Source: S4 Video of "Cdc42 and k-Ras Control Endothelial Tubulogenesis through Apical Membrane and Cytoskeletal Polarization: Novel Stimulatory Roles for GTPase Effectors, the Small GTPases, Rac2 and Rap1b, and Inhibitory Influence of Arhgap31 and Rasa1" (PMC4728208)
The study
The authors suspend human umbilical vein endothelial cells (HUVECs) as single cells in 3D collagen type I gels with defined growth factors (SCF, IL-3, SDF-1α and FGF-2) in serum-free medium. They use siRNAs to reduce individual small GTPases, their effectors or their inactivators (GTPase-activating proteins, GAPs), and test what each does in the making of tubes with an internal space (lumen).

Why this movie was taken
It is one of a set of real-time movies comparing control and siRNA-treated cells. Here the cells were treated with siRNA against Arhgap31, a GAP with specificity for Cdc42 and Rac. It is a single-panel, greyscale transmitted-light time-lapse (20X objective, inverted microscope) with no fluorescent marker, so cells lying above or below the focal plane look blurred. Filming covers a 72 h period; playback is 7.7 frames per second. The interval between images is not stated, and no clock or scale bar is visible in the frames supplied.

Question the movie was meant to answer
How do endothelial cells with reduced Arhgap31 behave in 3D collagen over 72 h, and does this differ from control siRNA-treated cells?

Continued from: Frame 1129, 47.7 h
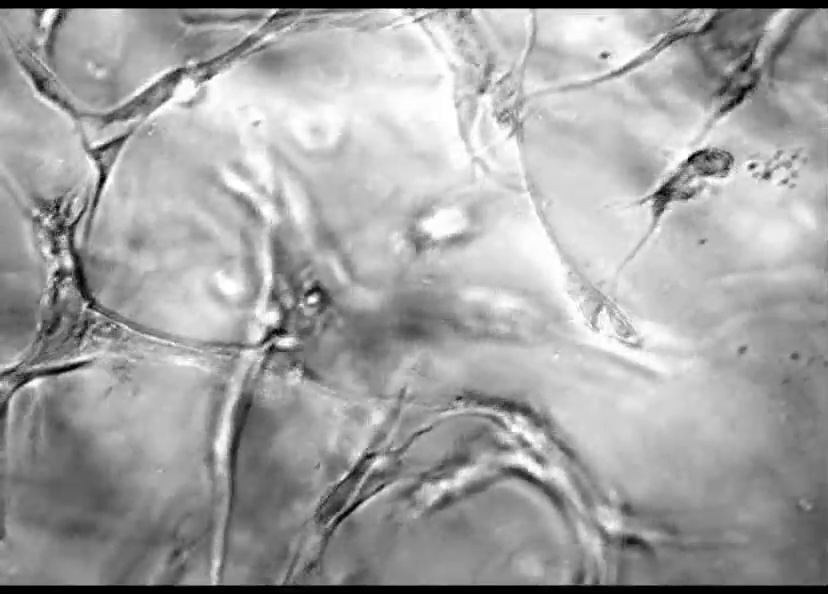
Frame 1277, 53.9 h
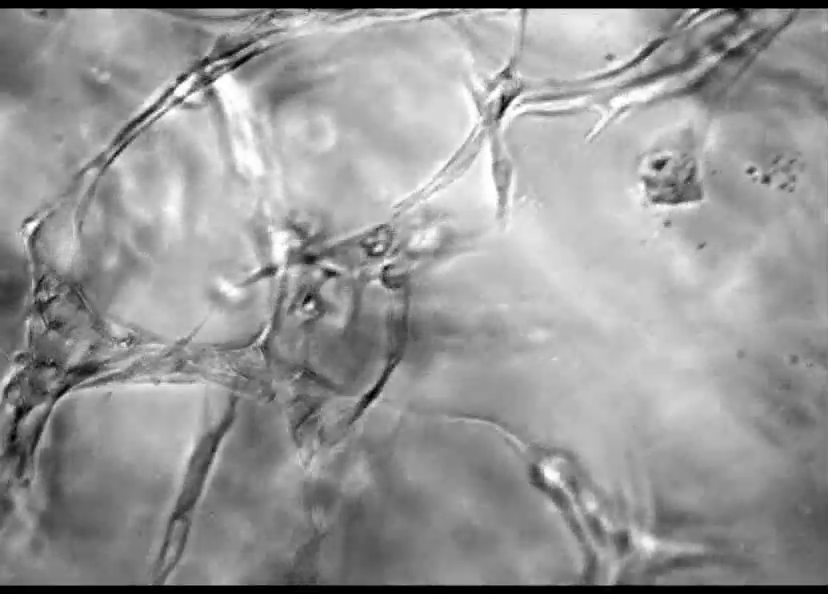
The cells now rebuild the network around the hub, this time into closed loops, while outlying cells are lost. The cell below the hub becomes a spindle by 48.7 h, extends upward, then draws up its rear by 53.9 h; it now edges a polygonal space, more likely enclosed collagen than lumen. The chain cell lets go at its far end and its body is drawn up the long thread to the central structure between about 49.5 and 50.7 h, as expected if tension outlasts adhesion. The central structure then sends out a new arm, which meets the cells above the hub by 51.8–52.9 h. Its arm to the upper-right cells also thickens.

The straight axis loses its lower half by 51.8 h while its upper half reaches the upper-left cord, so cell material has probably moved upward. The cords between spiky cluster and hub broaden into a web, reversing their thinning. Another cell climbs to meet them from below.

The darker cell and its rounded partner lose their processes and collapse into one angular, granular body by 53.9 h. At least one of the two may be dying after losing contacts, although cells can also round up reversibly. Arhgap31 siRNA leaves remodelling intact; no stable lumen is proven.

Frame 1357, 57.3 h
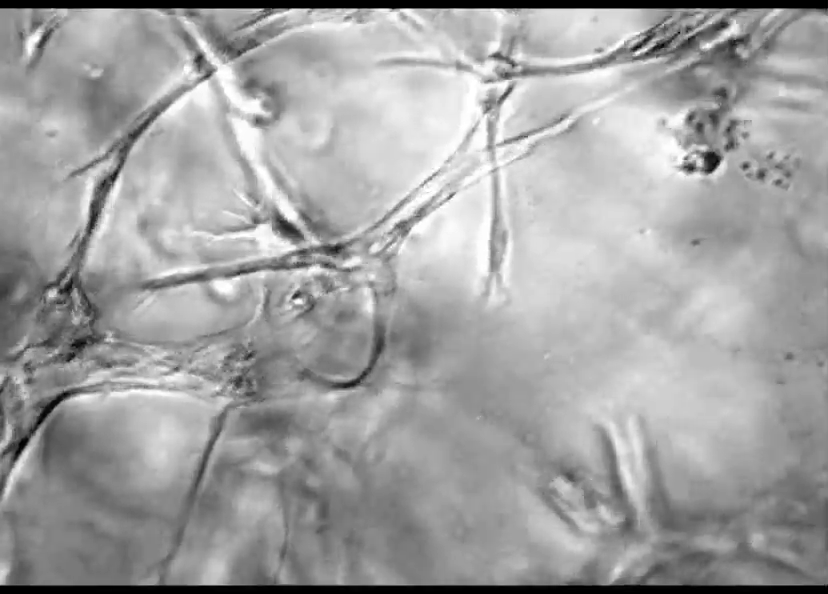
The cells now concentrate their connections on a junction above the hub while links to the band fail. The band's thread to the loop disappears by 54.5 h and its end becomes a granular stump; a paired process rises beside it from about 56.2 h. Meanwhile the straight axis reaches this junction by about 55 h, and a second strand from the upper-right cells joins it mainly after 55.1 h, doubling the central structure's arm. The junction sends a long sprout toward the web. The upper-left cord detaches from the web by 55.1 h, then rejoins within about an hour and thickens.

The spindle cell bends into a smooth arc, rounding the loop, then thins; tension around enclosed collagen explains this better than a lumen. A clear compartment in the central structure lasts about 1–2 h, another probable transient vacuole. The climbing cell slides back down, leaving a thread.

The angular body becomes a sphere by about 55.9 h, then pushes out small dark lumps from 56.4 h. This fits blebbing and fragmentation of a dying cell, but two cells went into this body, so one could be breaking up while the other is only rounded. Arhgap31 siRNA still permits rapid reconnection.

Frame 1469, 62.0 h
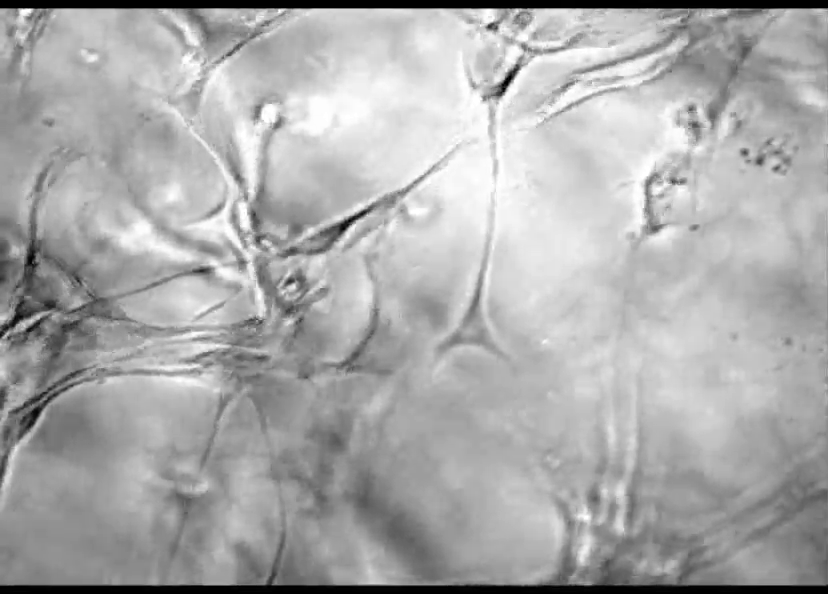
The cells now transfer the network's load from its upper-left cord to a new junction–web link. The junction's sprout reaches the web by about 58.9 h. The upper-left cord then thins, loses its web end between 60.5 and 61.2 h, and recoils upward, probably because tension outlasts adhesion. The web also probes the opposite way: a long, very fine process grows straight toward the band from about 57.7 h, reaches its greatest length near 59 h and fragments by about 61.5 h without a lasting contact. The arc of the loop thins to a thread over the same hours. Meanwhile a granular swelling, perhaps a rounded cell body, sits on the straight axis until 61.2 h, then disperses or spreads. The axis sends a process past the junction to the web, as its upper part becomes a thread.

The central structure's lower process lengthens and, from about 60.2 h, spreads into a forked foot, fitting Rac/Cdc42-driven protrusion on fresh matrix. Its doubled arm loses bulk and becomes discontinuous or leaves focus. The band's paired process climbs toward the granular body.

That body elongates and sends out a tapered end by 59–60 h, so a living cell probably persists among, or is moving, the debris. No stable lumen appears.

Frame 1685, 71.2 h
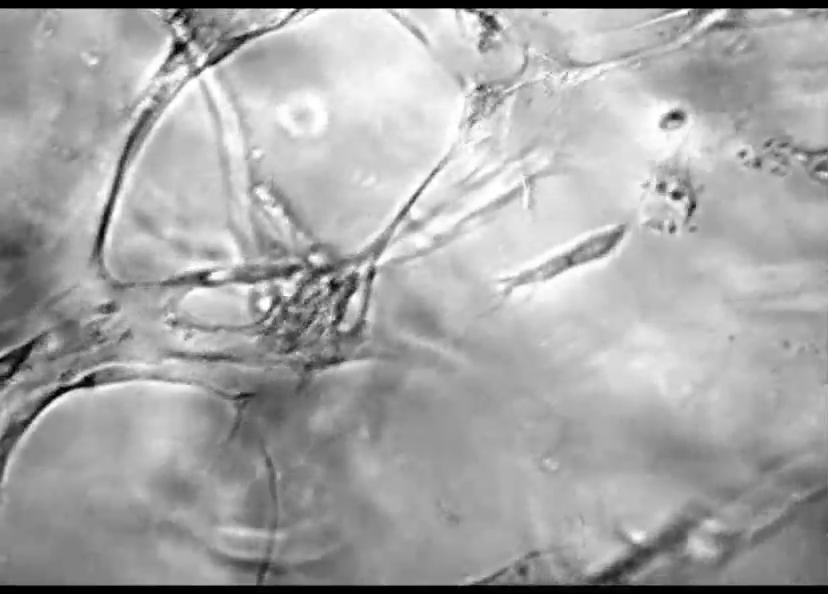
The cells now compact the junction above the hub and brace it with new arms, while one cell pulls away from the network. The central structure's foot meets a process from the web by about 63.1 h, but the long stalk parts from it at 63.6–63.8 h, within an hour of contact; its upper part recoils to a stub by 65 h, and the foot, left behind, becomes a club-shaped remnant drawn toward the web. Probably the foot's new adhesion held better than the stalk, which failed under tension. The spiky cluster's upward process meets the upper-left cord by about 66.6 h, restoring that route as a thick, smooth arc. A thread from the upper-right cells, free at its junction end at 65 h, is joined to the junction by about 67.3 h and thickens into a new arm from 68.1 h.

The junction becomes a knot of granules and small round compartments, perhaps crowded vacuolated cells or blebbing. Beside it, strands border a shrinking clear oval, more likely enclosed collagen than lumen.

The granular body separates into debris and a spiky cell with processes by 65.4 h, which leaves the debris as a smooth spindle by 70 h. A living, motile cell was therefore there, perhaps beside one that died. Arhgap31 siRNA leaves late motility intact; a lasting lumen is unproven, and any difference needs the control.

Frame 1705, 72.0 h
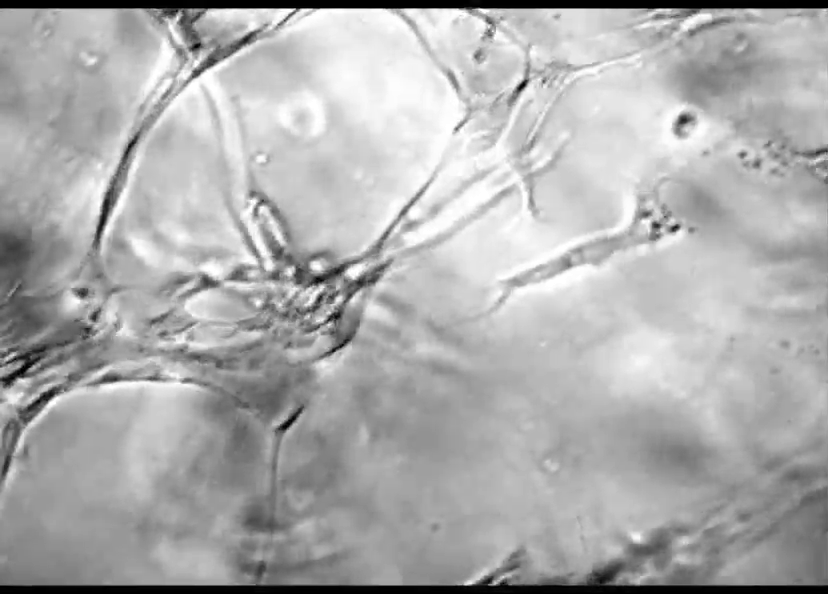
The cells end the film still remodelling. The horizontal strand joining the upper-left arc to the junction thins by about 71.6 h, then is no longer traceable by 71.9 h as the junction side shortens; the arc's foot stays spread toward the web. Tension probably outlasts this link while others hold. The upper-right cells extend branched processes down to the junction's arms, mainly after 71.5 h, and the thread below the web straightens and gains a thick tip.

The junction rounds its lower edge and keeps its clear oval, with a second compartment below. A short projection shows paired edges around a clear interior: perhaps a local lumen, perhaps a folded cell.

The spindle cell reaches back to its debris by about 71.4 h and the granules gather at its tip, so it may be pulling on them or engulfing them.

At 72 h, Arhgap31 siRNA cells thus still protrude, connect and retract; a lasting lumen and any difference from control remain unproven here.

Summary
Endothelial cells build tubes by gripping collagen through integrins. Cdc42 and Rac are known to be needed for vacuole formation and lumen assembly, together with matrix tunnelling by MT1-MMP (PMC9441561). Arhgap31 normally helps switch these GTPases off.

At 0 h most cells are round or spiky, though one elongated structure already holds clear compartments. The cells probe and retract until about 10 h, then form branched cords by 13.5 h and join separate assemblies by 21.5–24 h. From 27 to 48 h they repeatedly break, rebuild and reroute links as cell bodies move along the strands. Vacuole-like compartments appear, including a row at 35.2 h that seems to merge into larger ovals and then collapses by 36 h.

By 53.9 h the cells form larger loops, probably around collagen, with several parallel-edged arms. They later compact material into a granular junction, which remains connected and active at 72 h. Tension probably straightens retained links and makes failed ones recoil.

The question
The movie answers the question partly. Cells treated with Arhgap31 siRNA survive in large part, protrude, assemble into multicellular networks (0, 21.5 and 33.1 h) and keep remodelling to 72 h. The movie has no control panel, but the study's two control siRNA movies show the same order of events: round cells, cords by about 13 h, then a network rebuilt to 72 h. The image changes over one hour by a similar amount here as in the controls (averages per 12 h of 0.47–0.66, against 0.44–0.63 and 0.56–0.69), so the pace shows no clear difference. The Cdc42 siRNA movie changes less (0.37–0.49) and forms only short, isolated cords. This crude index depends on focus and cell density, and each condition is one field.

Lumen formation is unresolved. One control field holds a wide, smooth-edged segment for many hours late in the film, and the authors describe defined lumens in controls; no comparable lasting space is clear in this field. Parallel-edged segments at 33.1 and 53.9 h, and the paired-edged projection at 72 h, could be tubes, flattened cords or adjacent processes. Loss of a brake on Cdc42/Rac could predict more lumen and sprouting, but VEGF-treated cells lacking Arhgap31 sprout less, with no rise in basal active Rac1 (PMC4895392). This single field demonstrates neither outcome; lumen area measured across many fields would be needed.

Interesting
1. Vacuole-like compartments repeatedly appear and vanish. In the row at 35.2 h a partition fades, the largest oval lengthens about 1.7-fold within roughly 20 minutes, and all are gone by 36 h. Fusing vacuoles and keeping a lumen may be separate steps, with GTPase cycling needed for the second. Confidence: moderate for merging and transience, low for mechanism. Test: image a fluid-phase dye and Cdc42/Rac activity sensors, with control and rescued cells.

2. A cell body appears to travel along the arm toward the central structure (about 28–32 h), after which the link behind it is lost. Cords may act as tracks, and departure may prune them. Confidence: moderate; overlap in depth could mislead. Test: mosaic nuclear labels with 3D tracking.

3. Two cells collapse into one granular body (53.9 h), which rounds and blebs, then separates into debris and a motile spindle (from 65.4 h) that touches the granules again at 71.4 h. One cell may have died while its partner survived and later pulled on or engulfed the remains. Confidence: high for motility, moderate for one death, low for engulfment. Test: caspase and membrane reporters with labelled debris.

